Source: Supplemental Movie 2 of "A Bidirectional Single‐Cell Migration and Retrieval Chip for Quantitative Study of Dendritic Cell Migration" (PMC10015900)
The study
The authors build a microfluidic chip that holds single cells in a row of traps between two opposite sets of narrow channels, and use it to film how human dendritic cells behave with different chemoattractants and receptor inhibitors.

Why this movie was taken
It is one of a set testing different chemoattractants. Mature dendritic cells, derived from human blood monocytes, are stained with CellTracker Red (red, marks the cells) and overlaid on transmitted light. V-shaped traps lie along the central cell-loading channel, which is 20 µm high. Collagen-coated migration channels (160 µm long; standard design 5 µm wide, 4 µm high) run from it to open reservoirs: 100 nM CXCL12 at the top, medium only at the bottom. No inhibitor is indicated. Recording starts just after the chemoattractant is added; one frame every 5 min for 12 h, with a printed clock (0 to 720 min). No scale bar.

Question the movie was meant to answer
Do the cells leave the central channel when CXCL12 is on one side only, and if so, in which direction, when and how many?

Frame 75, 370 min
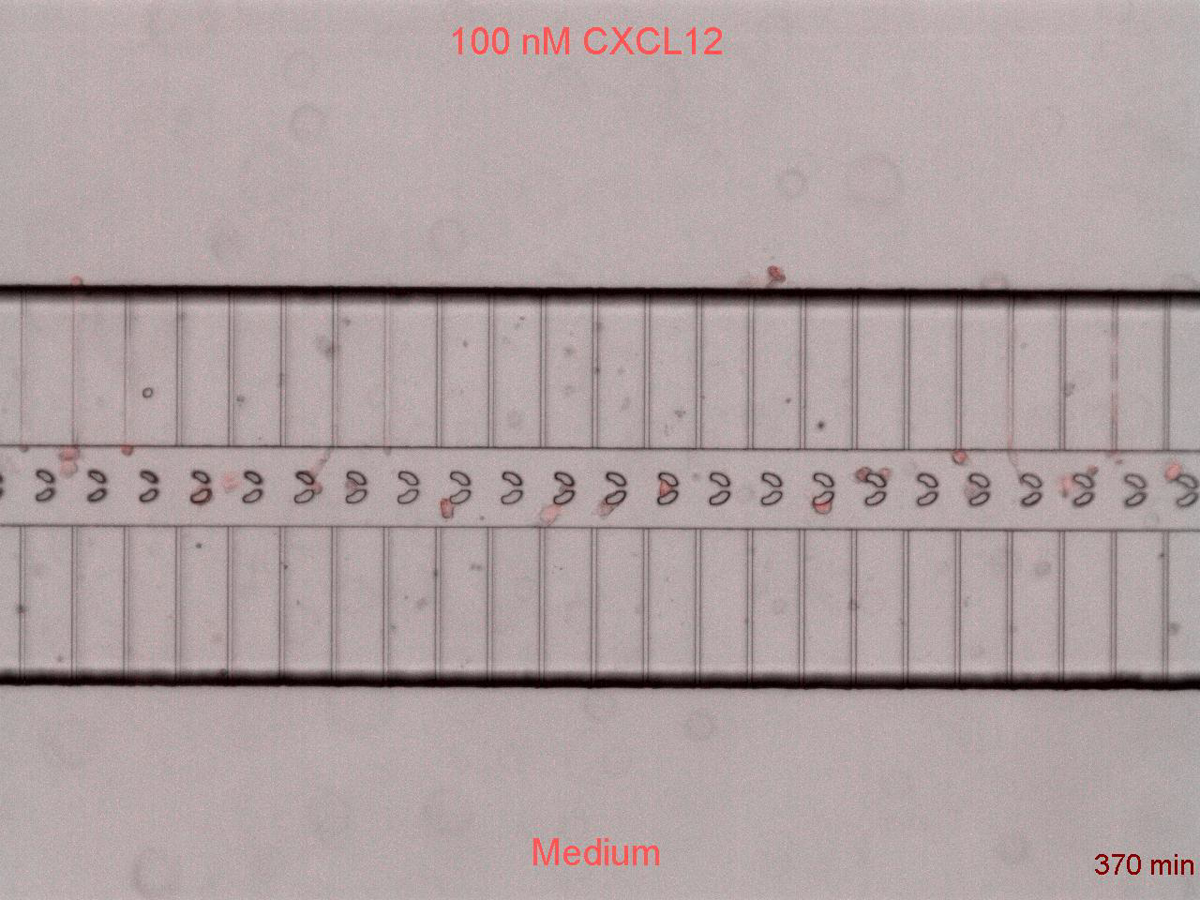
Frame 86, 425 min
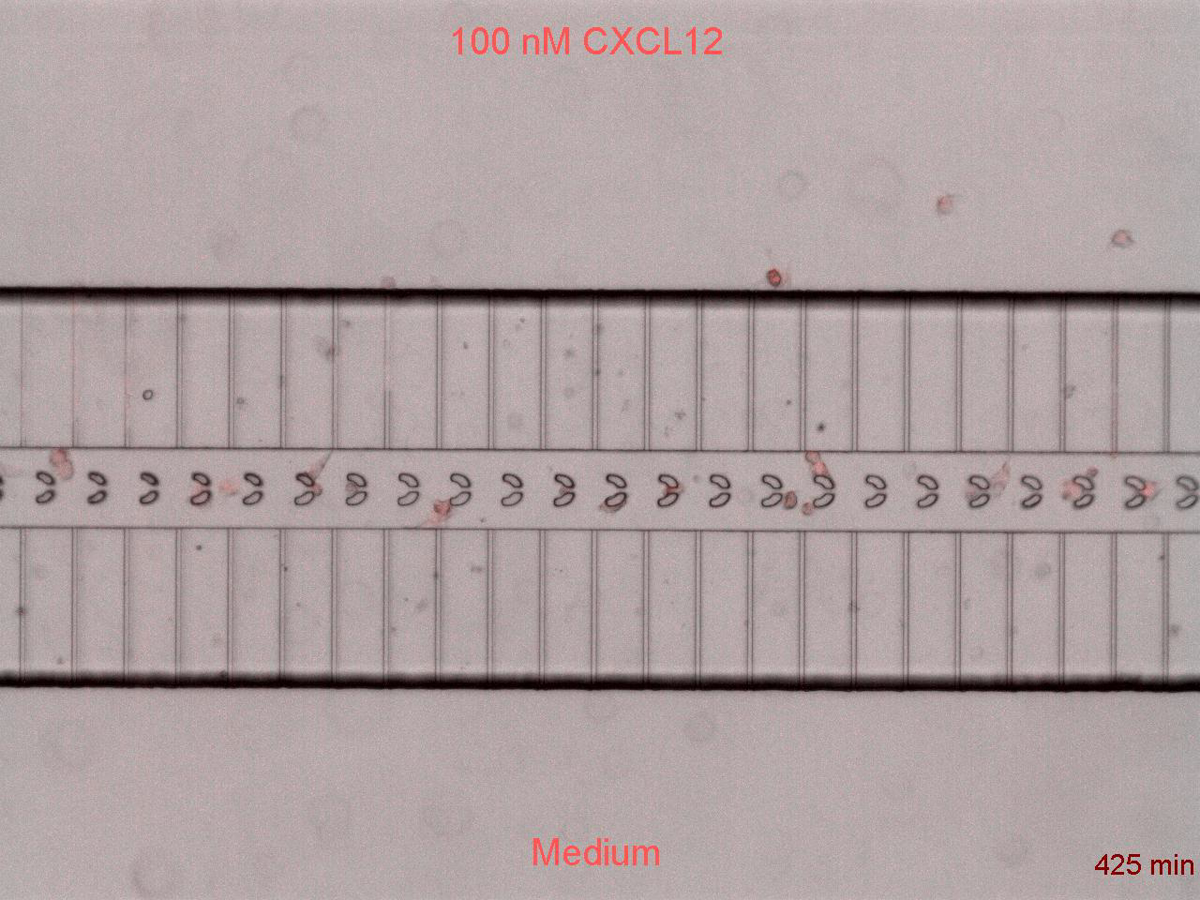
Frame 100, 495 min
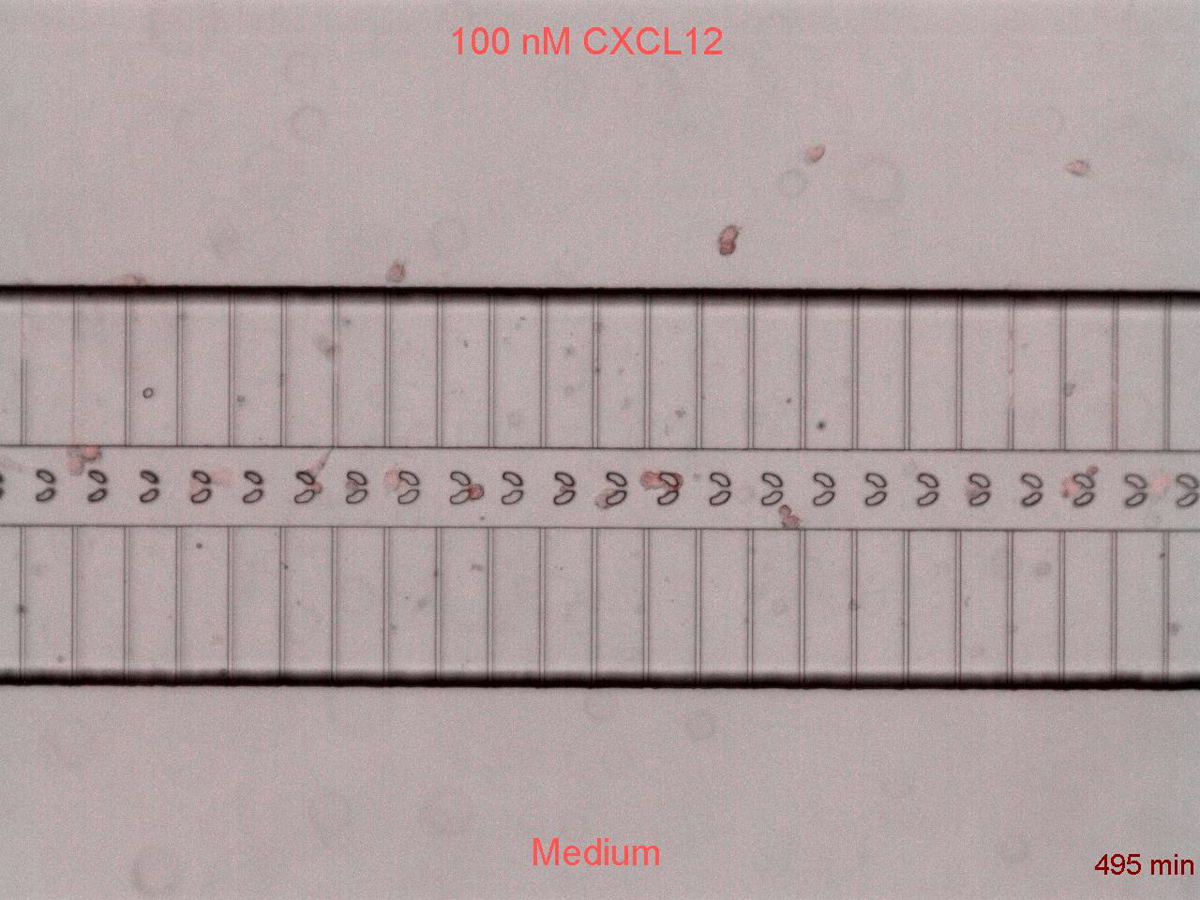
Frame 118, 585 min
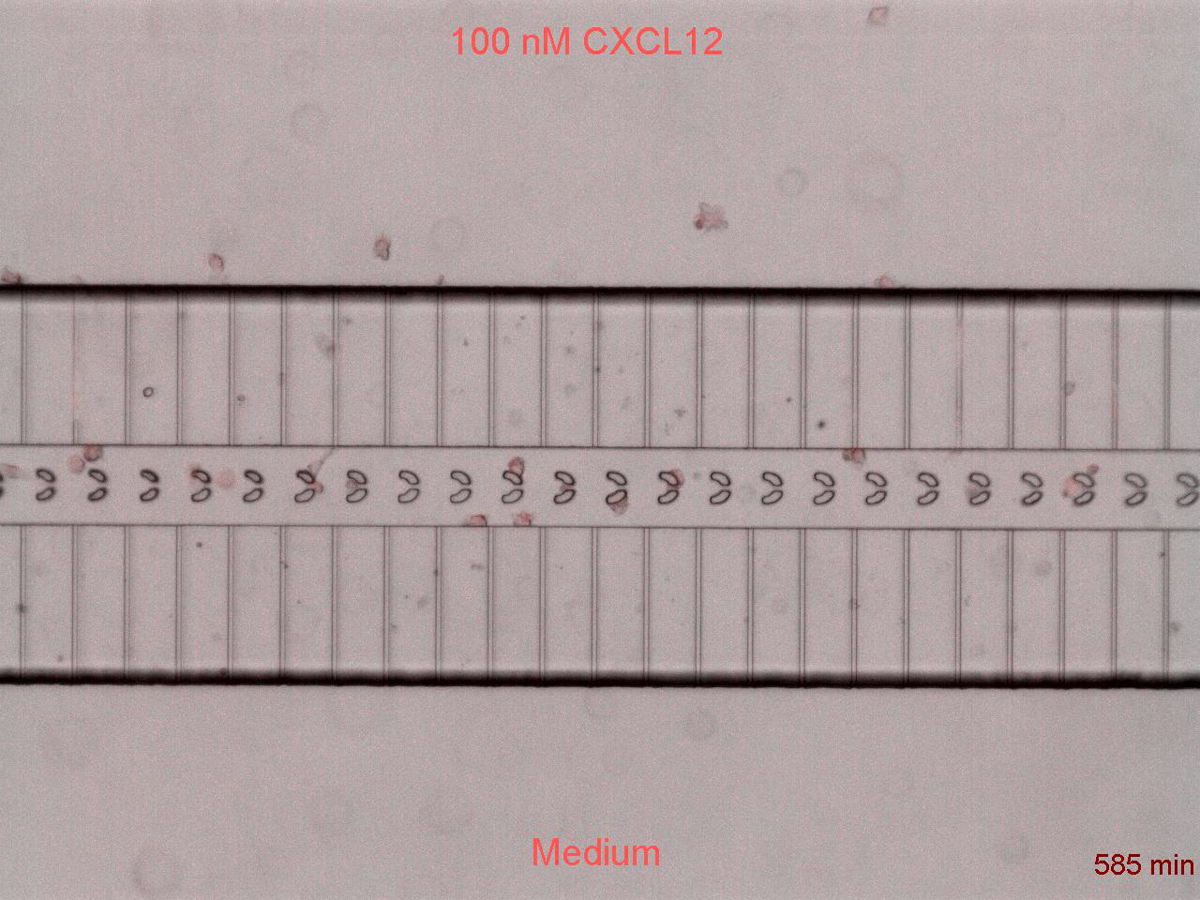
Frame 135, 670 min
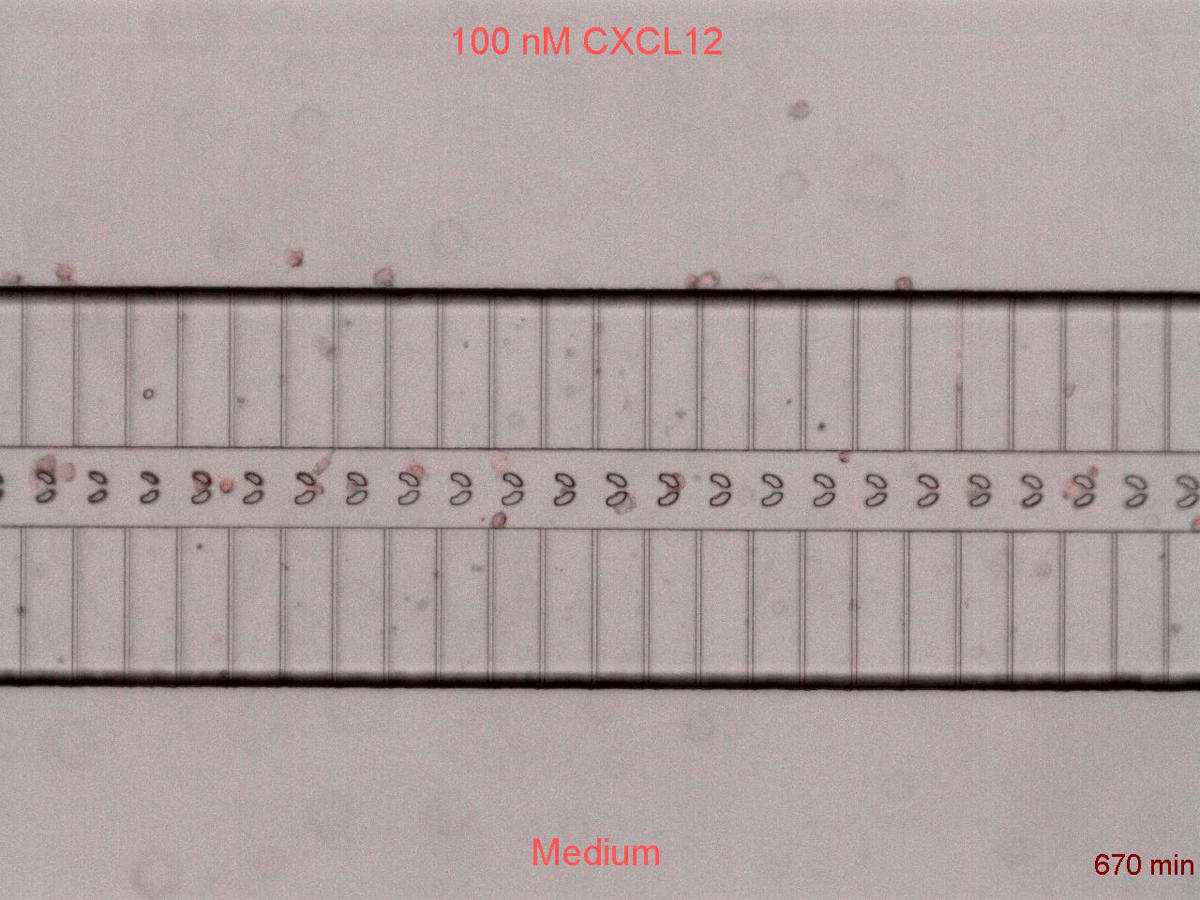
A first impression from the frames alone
An escaped cell goes back down the CXCL12 gradient through its own channel, and the same channel is later climbed again. Seen: a cell is rounded in the CXCL12 reservoir by about 345 min. Label refills the outer half of its channel from about 375 min and reaches the central channel by about 495-515 min. A cell then climbs the same channel from about 565 min and rounds outside by 655 min. The return takes over 2 h at roughly 1 µm/min, so it is not a brief slip. Established: strong CXCL12 exposure desensitises and internalises CXCR4, and high CXCL12 can repel some leukocytes. Inference: time in the reservoir may blunt or invert the response, which recovers once the cell is back in low chemokine. A flattened gradient or non-directional re-use of an open gap fits equally well. Identity is uncertain for the second climb because three cells touch at the inner entrance.

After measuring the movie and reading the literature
Two escaped dendritic cells crawl back, then leave again
In one movie, 2 of about 9 human dendritic cells seen to squeeze out into an attractant-filled reservoir (one of them identified only as probable) went back through a narrow channel to its low-attractant end, after which that channel was climbed out of again, probably by the same cell; why they did so was not tested.

The cause of the return was not tested: no receptor measurement, gradient tracer, no-gradient control or second CXCL12 movie was available. What is seen is that 2 of about 9 filmed exits in this movie were followed by a full-length return from the CXCL12 reservoir, while 0 of 3 comparable movies show one.

In channel 2 the first reader's event holds. An empty channel has two dark walls that fade where a cell fills it; kymographs and thresholds with empty channels as controls show three successive occupations. The first cell clears the outer end by frame 69. The channel refills from outside at frames 71-72 while its innermost 20 pixels stay open until about frame 89. The body is drawn in and emerges centrally at about frames 102-106. A second climb ends outside by frame 132. The return starts near 350 min, not 375, and is a fast front, a stalled body and then ordinary speed, about 2.4 um/min.

The escaped cell was the only one outside, so the return is very probably its own. The second climb is probably the same cell, since two residents became three and then two of similar look; three cells touch, so an exchange is possible.

A second event went unnoticed. A cell leaving channel 20 slid along the wall and, probably the same one, entered channel 19, reached its inner end, and climbed out by frame 144. Its descent is patchy in the measurement and another reservoir cell was near, but its climb is clean and no other cell was at the inner mouth.

I favour opportunistic re-use of an opening, at about 55%, because re-entry began within a few frames of leaving and one cell used a neighbouring channel. Against this, about 13 CCL19 exits gave no full return; the difference is not significant, so neither equal chance nor CXCL12 specificity is shown. Desensitisation stays possible, since leading parts were exposed for longer. A CCL19 cell also reversed inside its channel, which argues against a CXCL12-only effect. The authors' dextran gradient is stable from 4 to 24 h, but was not measured here.

The text and Figures 2, 3 and S3 that I opened do not report returns; Figures 1 and 4 were not opened because calls ran out. The nearest opened paper reviews neutrophil reverse migration. What remains as new is two dendritic-cell events, of practical use mainly because single-passage scoring would hide them.

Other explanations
1. CXCR4 desensitisation, internalisation or CXCL12 repulsion (about 20%). For: 2 events with CXCL12, none with CCL19; would explain descent then recovery. Against: fully outside for only about 1-3 frames in channel 2, though front parts were exposed from about frame 57; about 7 of 9 exited cells showed no re-entry; an in-channel reversal also occurs with CCL19 (channel 16), so turning back is not CXCL12-specific. Untested: receptor level, dose.
2. Flattened or reversed gradient (about 12%). For: no tracer here. Against: the authors' 10 kDa dextran is nearly stable 4-24 h, neighbours keep climbing, and no medium-side channel shows a completed transit.
3. Contact with cells at the inner entrance (about 6%). For: two cells touch the channel 2 mouth. Against: channel 19 had none at its mouth, only a trapped cell roughly one trap away.
4. Passive flow (about 5%). Against: neighbours move outward at the same frames; in channel 2 the body stalls while the front is extended.
5. Artefact or an inner cell protruding up (about 2%). Against: open inner stretch at frames 74-89; flat controls.

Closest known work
Nearest opened: PMC8653704 (passages only), a review of forward and reverse migration of neutrophils in microfluidic devices. Same: leukocytes moving away from an attractant site after arriving. Differs: neutrophils. What is left as new: 2 events of human dendritic cells going back down a tight channel from a CXCL12 reservoir and that channel being climbed again.
PMC5507070 (opened, passages): neutrophil recruitment to fMLP reservoirs stops as gradients stabilise; the passages describe no return through a channel.
PMC10015900 (source, opened): same device and cells; single passages only.
Abstract or opening only: PMC3897492 (neutrophils oscillate between two opposing sources), PMC8595366 (HL60 reversal in straight channels), PMC6422936 (neutrophil directional decisions), PMC6474329 and PMC8699733 (confined DC migration and persistence).

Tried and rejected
First run ran out of memory. First kymographs of the other movies had a wrong row offset; redone. Red signal is weak inside channels, so wall contrast was used. Main-movie channels 20 and 22 show triangular occupancy starting from the inner end (protrude and retract): not counted. CCL19 channel 16 has a rear edge that turns back inside the channel from about frame 130, and channels 9 and 13 show faint streaks near frames 57-63 that I did not check in the images; they could be brief partial re-entries, so the CCL19 zero applies to full re-entry only. Exit counts were read by eye. CXCL12 specificity was rejected (about p = 0.1). Literature search covered titles and abstracts only.

